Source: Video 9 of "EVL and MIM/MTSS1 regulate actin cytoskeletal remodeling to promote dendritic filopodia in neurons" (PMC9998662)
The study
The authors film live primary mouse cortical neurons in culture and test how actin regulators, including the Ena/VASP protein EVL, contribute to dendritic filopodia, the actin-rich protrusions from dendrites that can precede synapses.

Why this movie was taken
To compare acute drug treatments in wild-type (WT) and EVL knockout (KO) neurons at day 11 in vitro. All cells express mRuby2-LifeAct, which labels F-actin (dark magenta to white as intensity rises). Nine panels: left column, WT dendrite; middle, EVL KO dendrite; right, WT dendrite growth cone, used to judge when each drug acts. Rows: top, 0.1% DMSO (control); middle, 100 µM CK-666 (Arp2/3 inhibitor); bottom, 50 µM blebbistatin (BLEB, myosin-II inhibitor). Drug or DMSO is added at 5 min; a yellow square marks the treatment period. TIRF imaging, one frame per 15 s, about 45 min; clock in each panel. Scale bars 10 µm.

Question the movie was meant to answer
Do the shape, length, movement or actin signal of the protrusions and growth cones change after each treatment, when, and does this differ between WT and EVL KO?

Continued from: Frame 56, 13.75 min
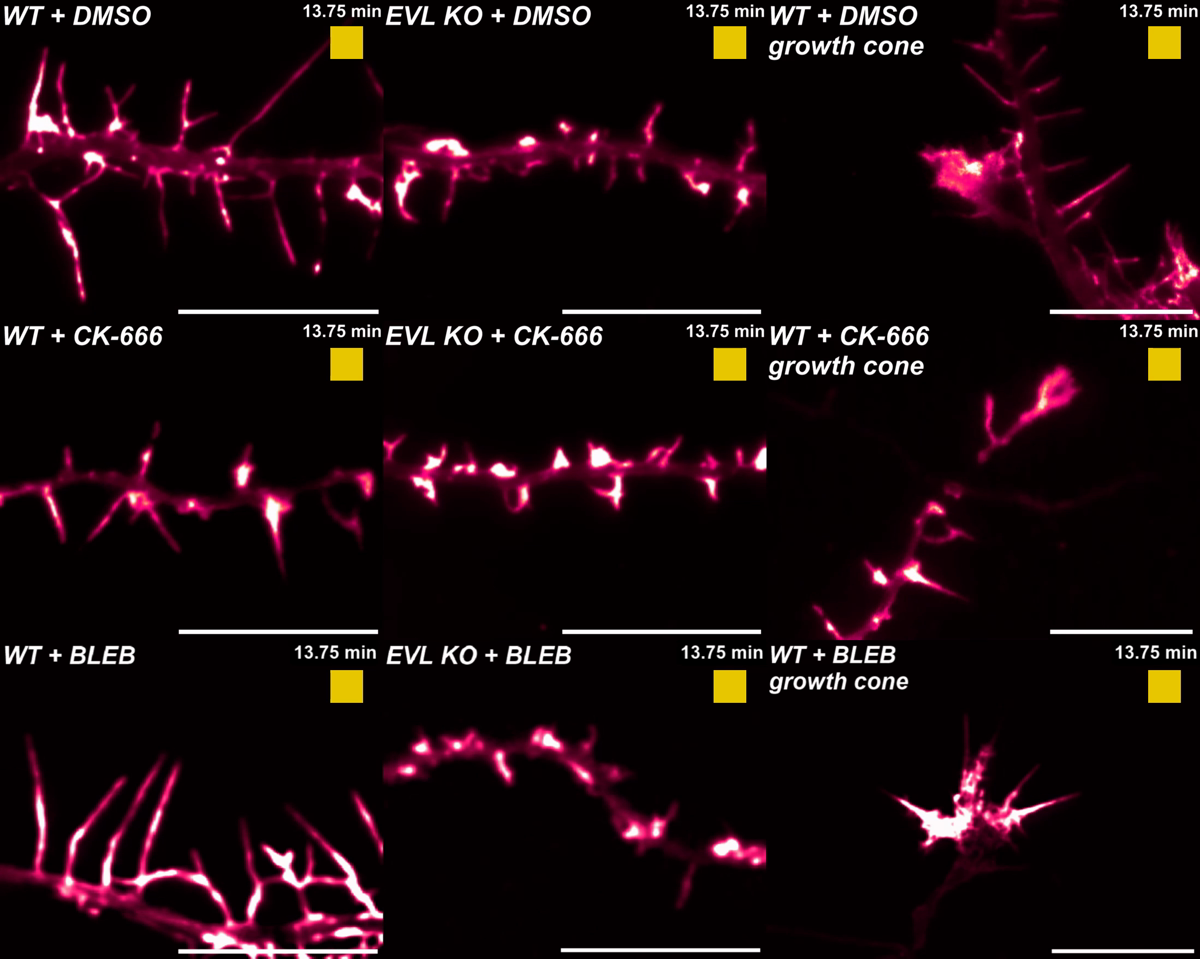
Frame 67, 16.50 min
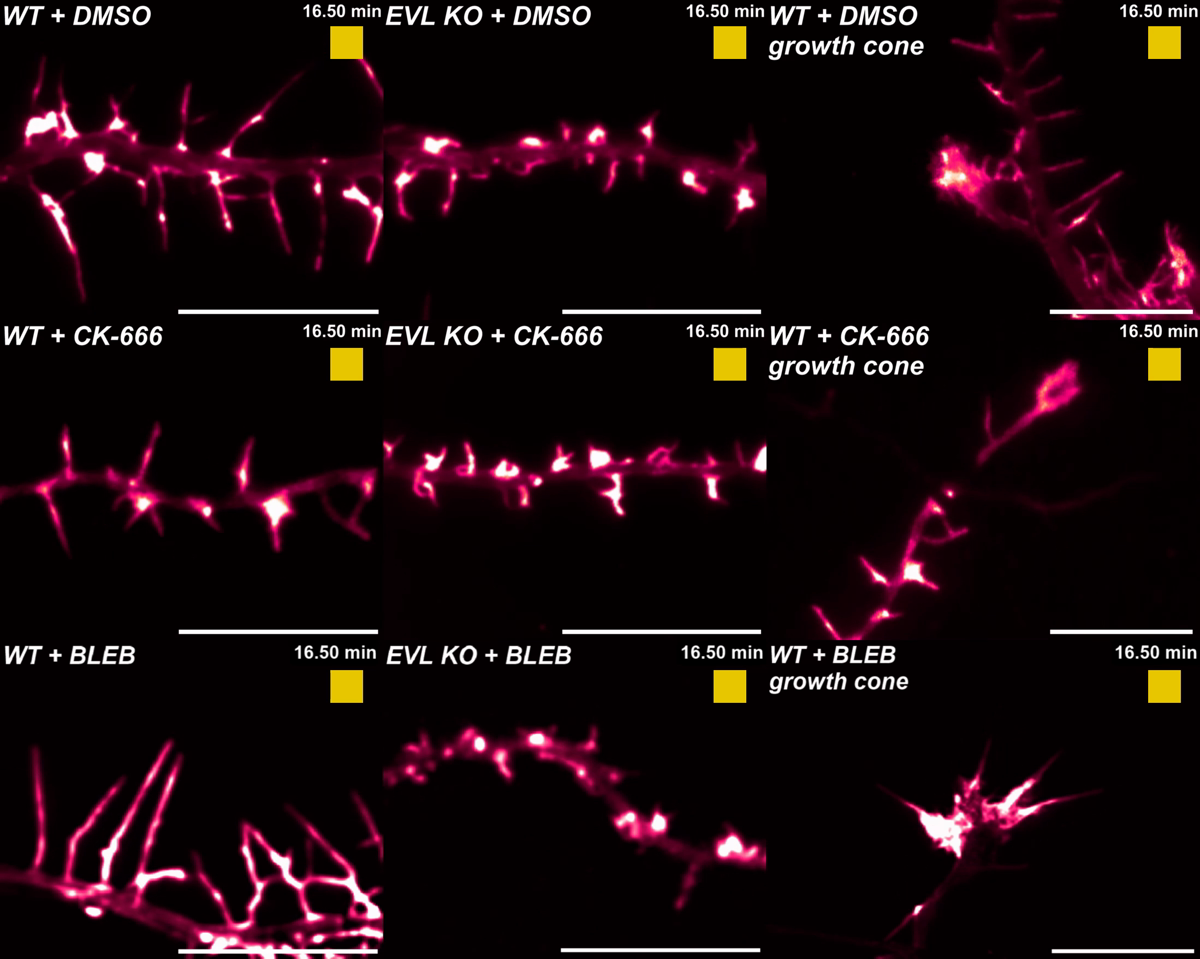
In CK-666, WT protrusions are still cycling quickly, so more than 11 min of treatment has frozen neither linear nor dense F-actin. The protrusion that last extended from a filled base collapses to a dim stub by 15 min, then rebuilds a dense, angular base by 16 min without regaining its length. Across the dendrite, a stub extends about 1.5 µm by 15.5-16 min and then partly retracts, while a pair of slender filopodia shrinks to stubs. Dense actin therefore need not feed the tip. EVL KO clumps open into hooks and loops but stay short.

In blebbistatin, a WT branch extends until it meets a neighbouring filopodium's tip by 15.5 min, and the F-actin link lasts to 16.5 min, though overlap could mimic joining. The nearby arch opens. Long filopodia mostly hold, whereas a long DMSO filopodium retracts about 2 µm.

The CK-666 cone hollows again and the DMSO cone compacts, weakening my link between narrowing and Arp2/3 loss. The blebbistatin cone bundles radially, then clumps again.

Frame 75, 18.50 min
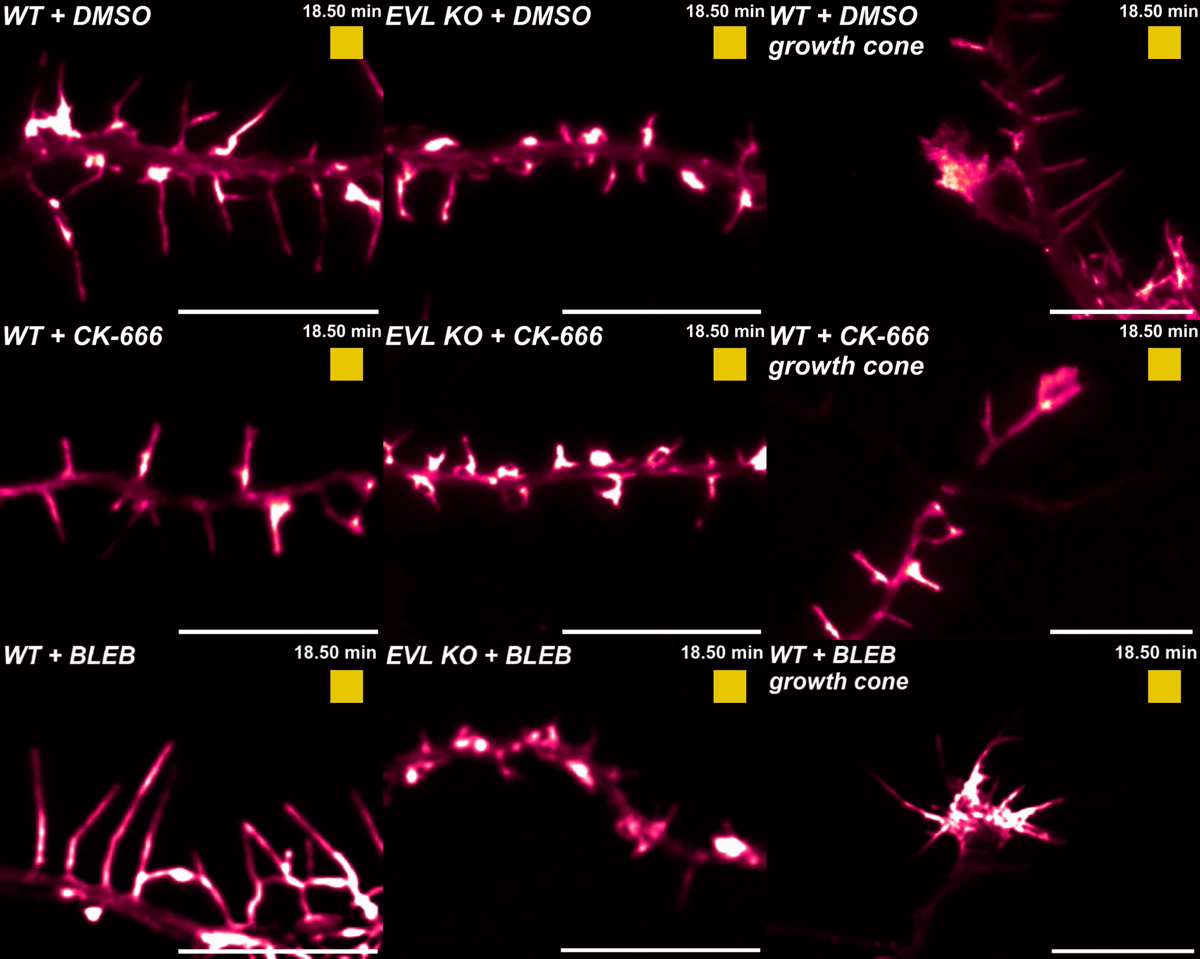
CK-666-treated WT dendrites are again losing dense basal actin while slender protrusions grow. Two clumps thin out by 18.5 min, one leaving a filopodium about 2 µm long, and the large angular base narrows into a thick column that reaches further from the shaft by 17.5 min. Filaments may be shifting from networks to bundles, but DMSO-treated WT also disperses one clump and builds another, so this is not specific to CK-666.

EVL KO under CK-666 now shows one outgrowth: between 17.75 and 18.25 min a stubby clump thins and sends out a dim process of about 1 µm. Linear elongation is therefore possible without EVL, perhaps through other Ena/VASP proteins or formins, though most KO clumps stay compact.

In blebbistatin, one long WT filopodium retracts about 2.5 µm while a branch at its base gains dense actin; a KO clump opens into a ring by 17.5 min, then fades. The blebbistatin cone's clump loosens into mesh, then radial bundles at 18.25 min, repeating its cycle. The CK-666 cone refills.

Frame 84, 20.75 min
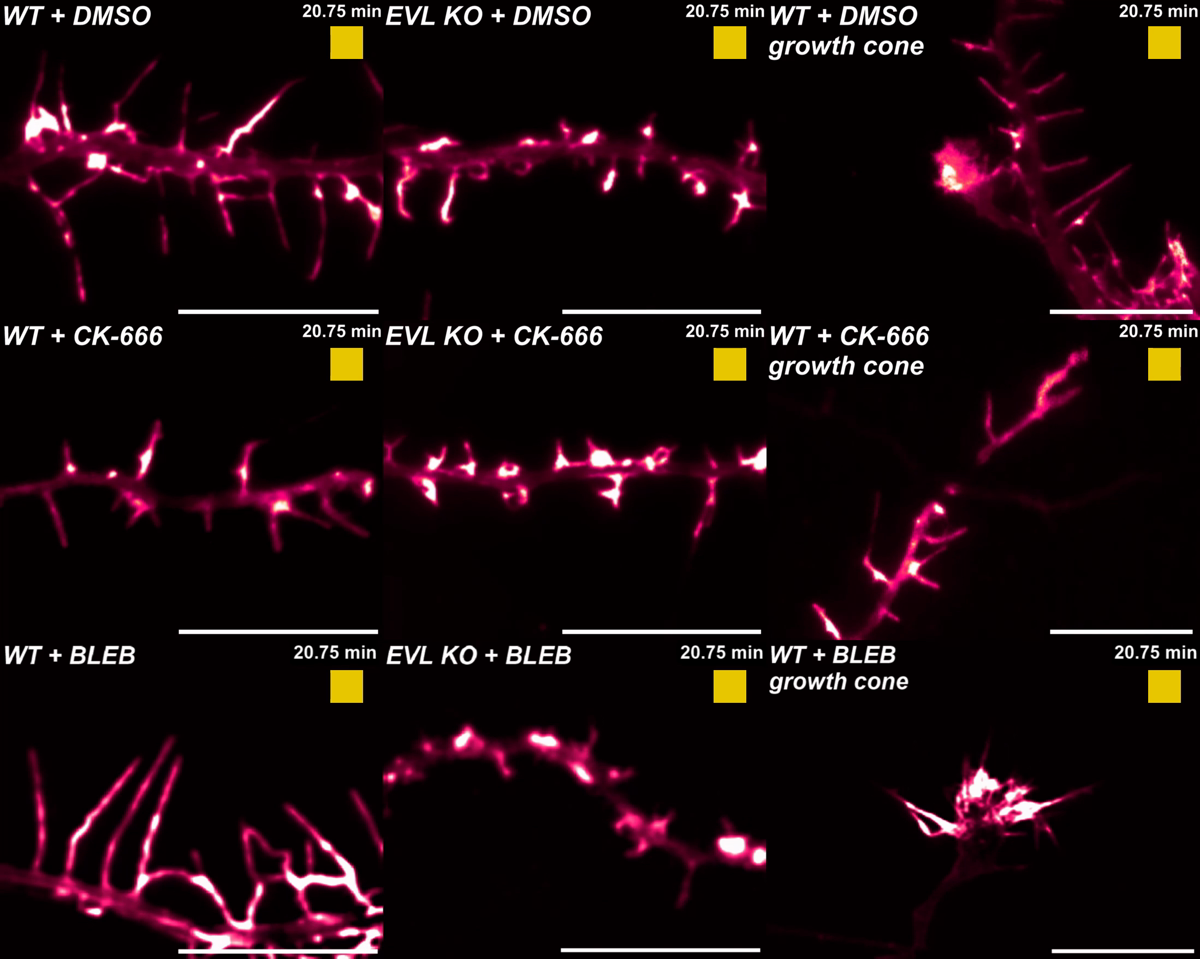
The CK-666 growth cone loses its broad end. It shoots a long spike from its front corner by 20-20.5 min while the ring-shaped F-actin bulb narrows from 19.5 min, leaving a thin, forked strand by 20.75 min; the F-actin-rich end shrinks from about 8 to 5 µm². The DMSO cone compacts but stays broad, so this revives the link to lost branched networks, pending whether the bulb refills.

EVL KO under CK-666 extends its new process about 2 µm by 19.5 min. It then fluctuates but stays long, strengthening the case that linear elongation can proceed without EVL, perhaps fed by actin released from branched networks. Most other KO clumps stay compact.

In CK-666-treated WT, a filopodium surges about 2.5 µm by 19.5 min, then kinks, its dim distal part swinging sideways. The neighbouring dense column dwindles to a basal spot with thin protrusions. The cone panel shows this same dendrite, so these responses are not independent.

In blebbistatin, two long WT filopodia grow about 1-1.5 µm, while the cone's spikes persist through 20.5 min, then clump again.

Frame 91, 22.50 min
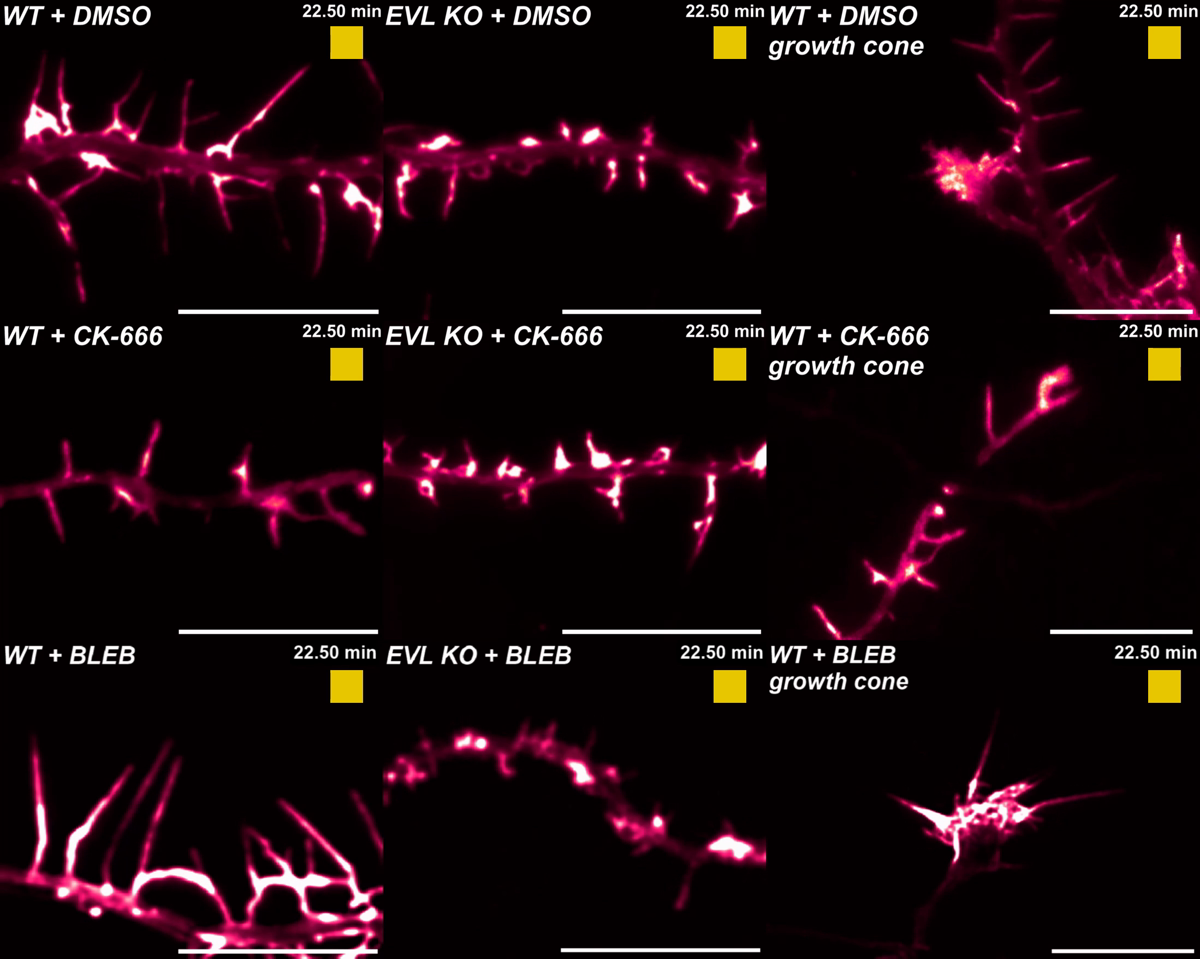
The blebbistatin cone pushes out its longest spikes of recent minutes: its forward spike lengthens about 2 µm between 21.5 and 22 min and is still out at 22.5 min, while a lateral one reaches about 3 µm further than at 22 min and the central clumps open into mesh. Weaker myosin-driven rearward flow could let tip assembly win, but this cone's cycling still makes that uncertain. Its KO counterpart disperses a clump amid short, thin protrusions.

In CK-666, the cone regains only a hooked F-actin end by 22.5 min, so its broad bulb has not recovered; this supports, without proving, poor branched assembly. On the dendrite below, a dim, thin filopodium disappears between about 21.5 and 22 min, leaving an F-actin-rich angular stub, so disassembly and basal gathering continue.

The long CK-666 KO process keeps its length overall, its dim tip reaching out and withdrawing. An F-actin patch on its shaft at 22 min shifts slightly toward the dendrite, perhaps carried rearward. DMSO-treated WT also extends a long filopodium about 1 µm as its thick shaft thins.

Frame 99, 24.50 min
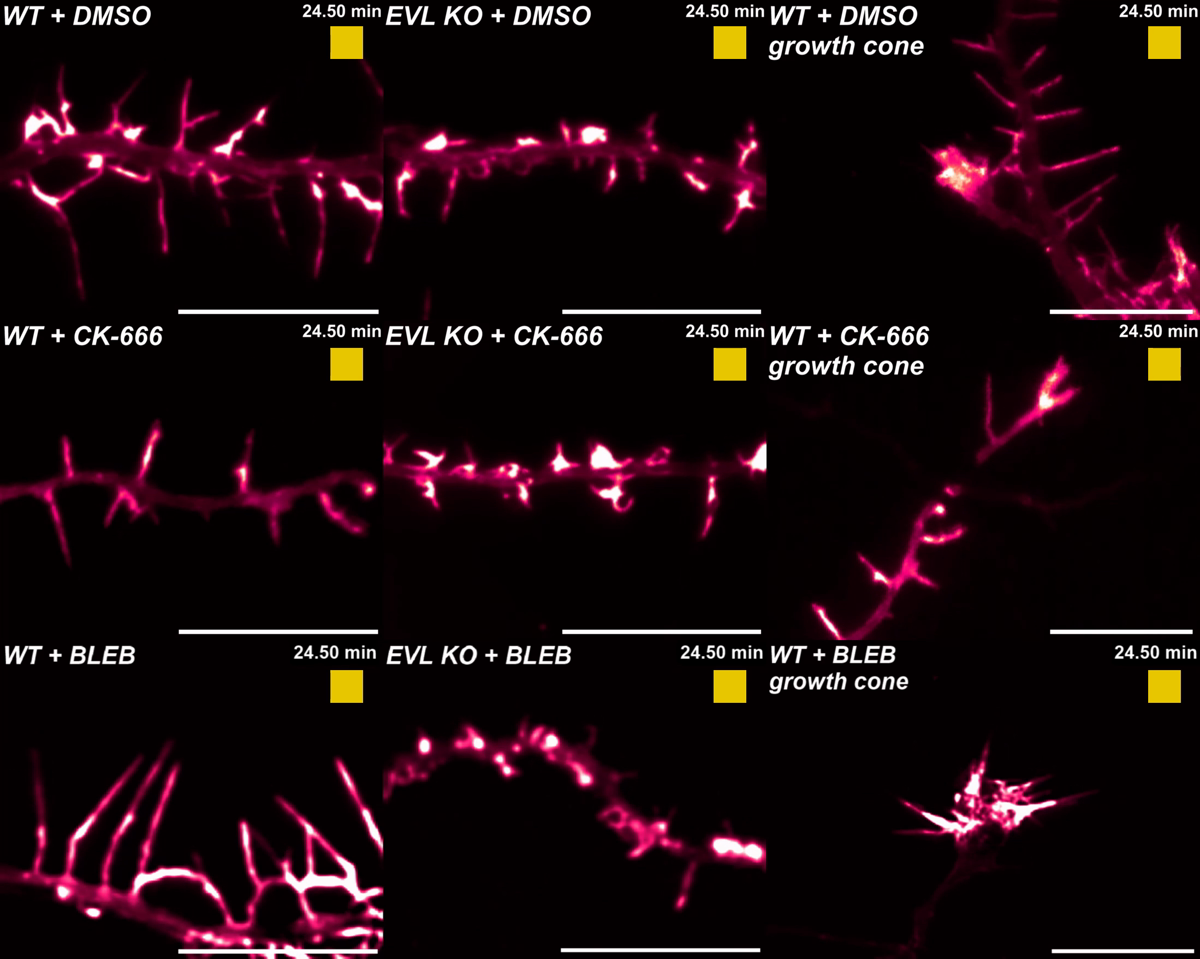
The CK-666 growth cone briefly rebuilds its bulb: the hook closes into a ring with angular corners by 23.25-24 min, its F-actin-rich end back to about 7 µm², and its side branch lengthens to about 4.5 µm, before the ring opens into a fork by 24.5 min. The earlier loss was therefore reversible after 18 min of treatment, so a broad F-actin end can still be made, through residual Arp2/3 activity or by bundles closing on each other.

Blebbistatin-treated neurons still shorten their protrusions. The cone's lateral spike pulls back about 2 µm and its forward spike less, leaving shorter, F-actin-rich bundles; disassembly or remaining flow could do this. On the WT dendrite, the outermost long filopodium bends almost at a right angle by 23-23.5 min and is straight by 23.75 min, probably another buckling or reoriented tip.

In CK-666, one WT filopodium grows about 2 µm by 24 min. The angular stub gathers F-actin around 23.5 min, then narrows to a thin stalk, while basal actin nearby disperses. The long EVL KO process retracts over 1 µm as a neighbouring clump enlarges, so its linear growth was not stably maintained.

DMSO-treated WT also retracts a long filopodium by almost 3 µm, mostly after 23 min, so retraction needs no inhibitor.

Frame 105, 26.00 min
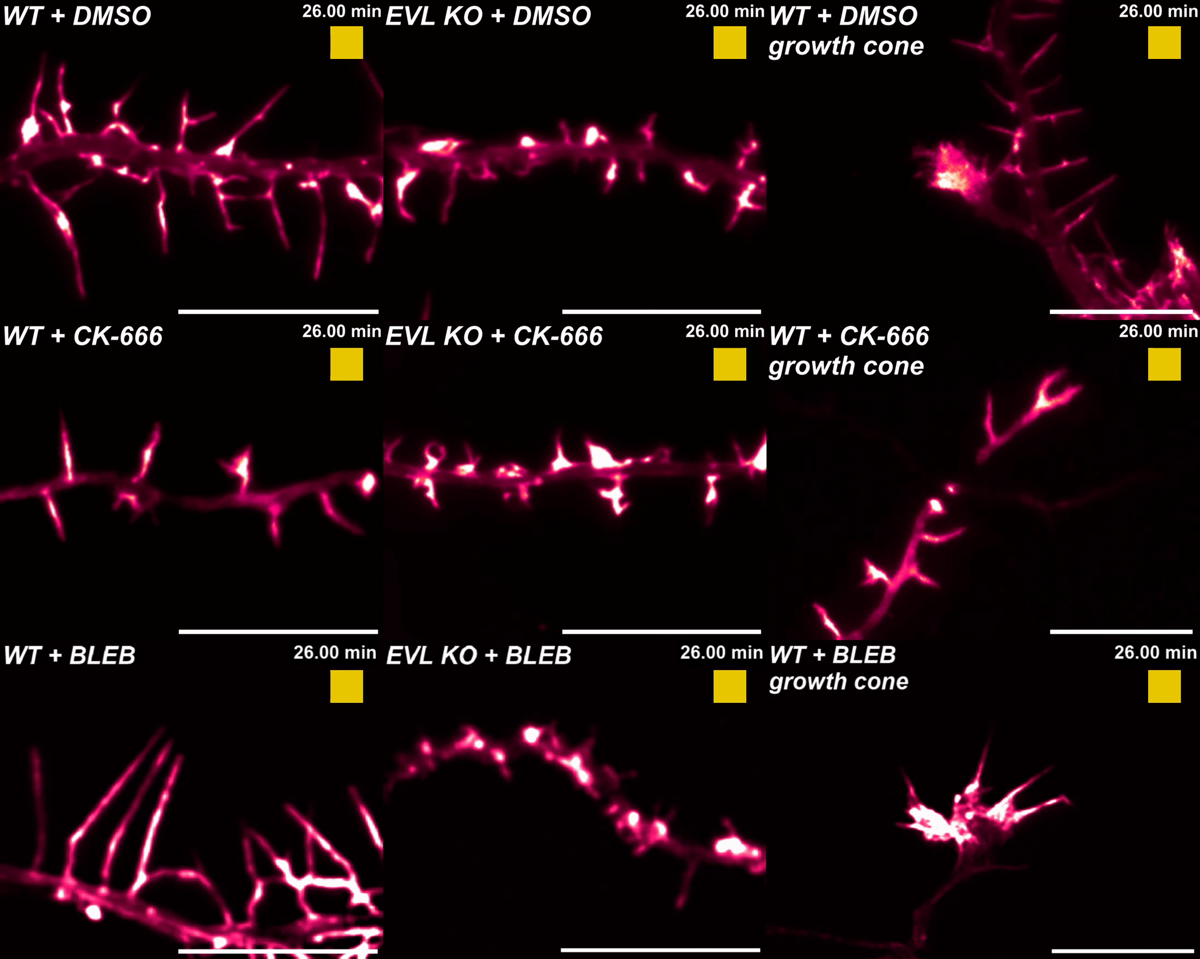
The long EVL KO process under CK-666 has now lost about half its peak length. It was over 5 µm long near 22 min and shortens by another 0.7 µm or so, mostly after 25.25 min, to just under 3 µm, while its F-actin condenses into a compact mid-shaft clump. Disassembly or rearward gathering probably outran tip assembly, so this KO outgrowth was transient.

CK-666-treated WT filopodia move independently: one grows over 1 µm while its opposite neighbour retracts similarly. The thin stalk regains a dense, angular end by 26 min, so compact actin still returns, through residual Arp2/3 activity or regrouped filaments. The growth cone does the opposite: its fork thins and the F-actin-rich end shrinks again to about 5 µm².

In blebbistatin, one long WT filopodium extends about 2 µm and another retracts over 1 µm, while the thick arch loses F-actin. A KO mesh condenses into two compact spots. The cone's lateral spike surges around 25.5 min, then withdraws, and dense actin gathers on its opposite side; gathering therefore persists despite treatment.

DMSO-treated WT matches this growth, extending two filopodia by about 1.5-2.5 µm as associated clumps shrink, so clump-to-filopodium remodelling needs no inhibitor.

